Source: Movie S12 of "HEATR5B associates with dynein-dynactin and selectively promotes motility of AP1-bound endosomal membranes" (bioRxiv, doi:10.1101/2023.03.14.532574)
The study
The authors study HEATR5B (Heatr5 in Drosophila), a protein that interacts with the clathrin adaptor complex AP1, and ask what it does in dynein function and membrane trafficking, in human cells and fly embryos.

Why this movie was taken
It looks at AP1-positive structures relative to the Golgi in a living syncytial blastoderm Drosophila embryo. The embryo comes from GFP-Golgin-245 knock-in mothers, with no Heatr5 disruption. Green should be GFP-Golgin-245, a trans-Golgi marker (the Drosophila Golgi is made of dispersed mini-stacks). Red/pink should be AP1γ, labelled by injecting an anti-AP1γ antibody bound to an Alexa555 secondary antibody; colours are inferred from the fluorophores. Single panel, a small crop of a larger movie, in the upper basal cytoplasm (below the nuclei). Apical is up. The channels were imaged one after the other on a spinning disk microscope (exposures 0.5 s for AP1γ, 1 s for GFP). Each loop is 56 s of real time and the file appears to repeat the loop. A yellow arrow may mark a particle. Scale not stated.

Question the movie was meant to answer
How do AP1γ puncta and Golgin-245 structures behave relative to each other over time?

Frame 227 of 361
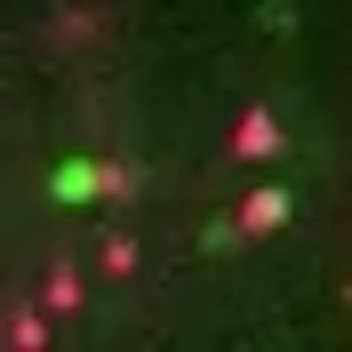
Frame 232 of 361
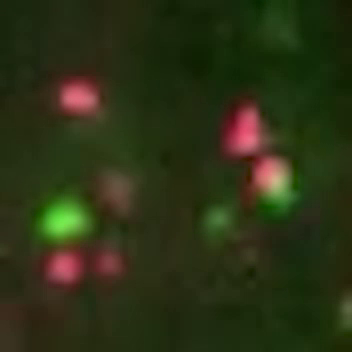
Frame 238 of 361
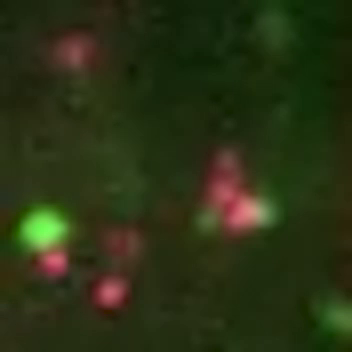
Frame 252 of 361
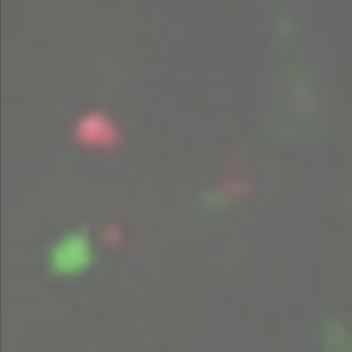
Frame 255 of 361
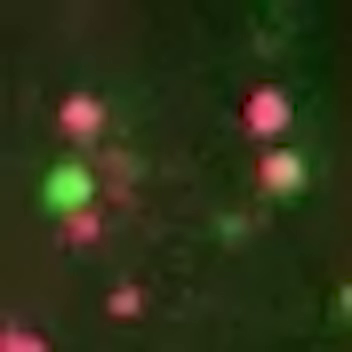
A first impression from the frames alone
An AP1-poor Golgi spot takes on mixed AP1γ/Golgin-245 signal as an AP1γ body arrives. Seen: up to about frame 232 this spot shows Golgin-245 with no obvious AP1γ. The elongated AP1γ body then descends onto it. By 243-247 the spot is brighter and mixed-signal, while the AP1γ body is dimmer than at the start. By 251 AP1γ lies mostly apical to a paler Golgin-245 spot, and the two stay together. Established: AP1 is recruited from cytosol to trans-Golgi and endosomal membrane, and fly recycling endosomes can attach to and leave Golgi stacks. Inference: a mini-stack may acquire an AP1 compartment by capturing a moving carrier or endosome, rather than only by local recruitment. Overlap within the resolution limit or a focus change could mimic this.

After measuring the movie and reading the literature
Moving AP1 body briefly overlaps a Golgi spot
In one event in one living fly embryo, a moving body carrying the sorting adaptor AP1 overlaps a small Golgi spot for about 12 seconds and then most of the gained AP1 signal is gone from the spot, so lasting capture is not shown.

What cannot be tested comes first. Whether the two structures touch in depth needs z-stacks, and how often this happens needs a screen that finds the known case; both of my screens missed it. Everything below concerns 1 event in 1 embryo; the file repeats a single 36-frame recording.

In the fly syncytial embryo the Golgi is a scatter of small stacks, and AP1-positive membranes travel among them. The first reader proposed that an AP1-poor stack gains AP1 by capturing a moving AP1 body.

The encounter is in the pixels. I unmixed the display colours and followed the faint Golgin-245 spot. Its AP1 signal is near noise through frame 233 (4.6-9.3; noise 5.6), creeps up as the body nears, and reaches 40-69 in frames 242-249. In 6 of 6 frames from 244 to 249 an AP1 peak lies within 3 display pixels of the Golgin peak, with the neighbouring double-labelled structure at least 29 pixels away. The AP1 body splits into two lobes and dims as it arrives. A rise that comes with a tracked body argues against gradual recruitment from cytosol.

Two parts of the description fail. The Golgi spot does not brighten; it looks paler because AP1 is added. And the pair does not stay together. By frame 251 the main AP1 peak is 34 pixels away (about 0.9 µm, scale inferred). The parent movie S10 runs on: in 8 of 8 kept frames at 163-177 the nearest AP1 peak is about 1.1-1.9 µm from the spot.

The loss is not shown to be complete. The spot's AP1-to-Golgin ratio has median 0.78 before contact, 1.73-2.85 during it and 0.97 in 163-177. Other dim Golgi spots read 0.80 and 0.91 in the same periods, so that excess is not specific. Later (179-203) the spot reads 1.12 against 0.74 for others, but it is dim then and its identity less sure. Small partial transfer therefore remains possible.

Best reading: a roughly 12-second overlap, by contact or close passage, after which most AP1 signal leaves. Contact, endosomal identity, motor transport and transfer are inferred or untested.

This is ordinary for the system. The paper says AP1 puncta often engage the edge of Golgin-245 structures, and Fig 7A shows one touch and leave, the S11 event. A review describes repeated attachment and detachment of recycling endosomes and Golgi in fly cells. New here is only one more, unmarked, example.

Next test: fast two-colour z-stacks with endogenously tagged AP1, measuring AP1 on each stack before and after contact.

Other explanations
1. Passage at a different depth without contact (25%). For: single plane, sequential channels, AP1 dims on arrival. Against: peaks coincide for six frames and shift together. Not decidable here.
2. Capture with AP1 kept, wholly or in part (about 15%). For: small ratio excess after contact. Against: most of the AP1 signal leaves; AP1 peak already 34 display px (about 0.9 µm) away at 251; excess in 163-177 matches that of other dim Golgi spots.
3. Local recruitment from cytosol (about 3%). Against: the rise coincides with a tracked body and reverses within seconds.
4. Colour bleed from the neighbouring structure as whole cause (about 2%). May add to 234-241; does not explain a separate AP1 peak at 244-249.

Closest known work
Nearest opened: PMC10690479 (passages read), the published version of the source. Same: AP1 movement to Golgi and proposed AP1 delivery to the TGN. Differs: I did not see this individual event described in the passages read.
PMC9096111 (passages read), review: Golgi and recycling endosomes repeatedly attach and detach in Drosophila S2 cells (Fujii et al. 2020a), TGN appearing to behave with RE. Same: reversible association. Differs: cultured cells, no AP1.
PMC7202783 (opened): restates separation and re-association of REs and Golgi stacks; shows association in sea urchin embryos. Differs: no AP1.
PMC5807400 (abstract opening only): golgin-245 captures AP-1-derived vesicles in a tethering assay.
The primary paper (J Cell Sci 2020, jcs236935) was not found by search and not opened.
Left as new: one more, previously unmarked, example of a reversible AP1-Golgi encounter, with its time course.

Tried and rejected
Golgi spot brightening: rejected, Golgin does not rise. Stable union: not supported by S10 follow-up. Full return to baseline, which I first claimed: narrowed, because a small excess remains. Repeats as replicates: rejected. Automated contact screens of S10: the first gave contacts within 3 px of 1.5% against 0.4% in a time-shift null, but its Golgin filter would exclude overlapped spots such as the known one. The second did not carry the S12 spot's track through contact and gave 1 event against 5-14 in nulls. Both fail the positive control, so neither result is used.

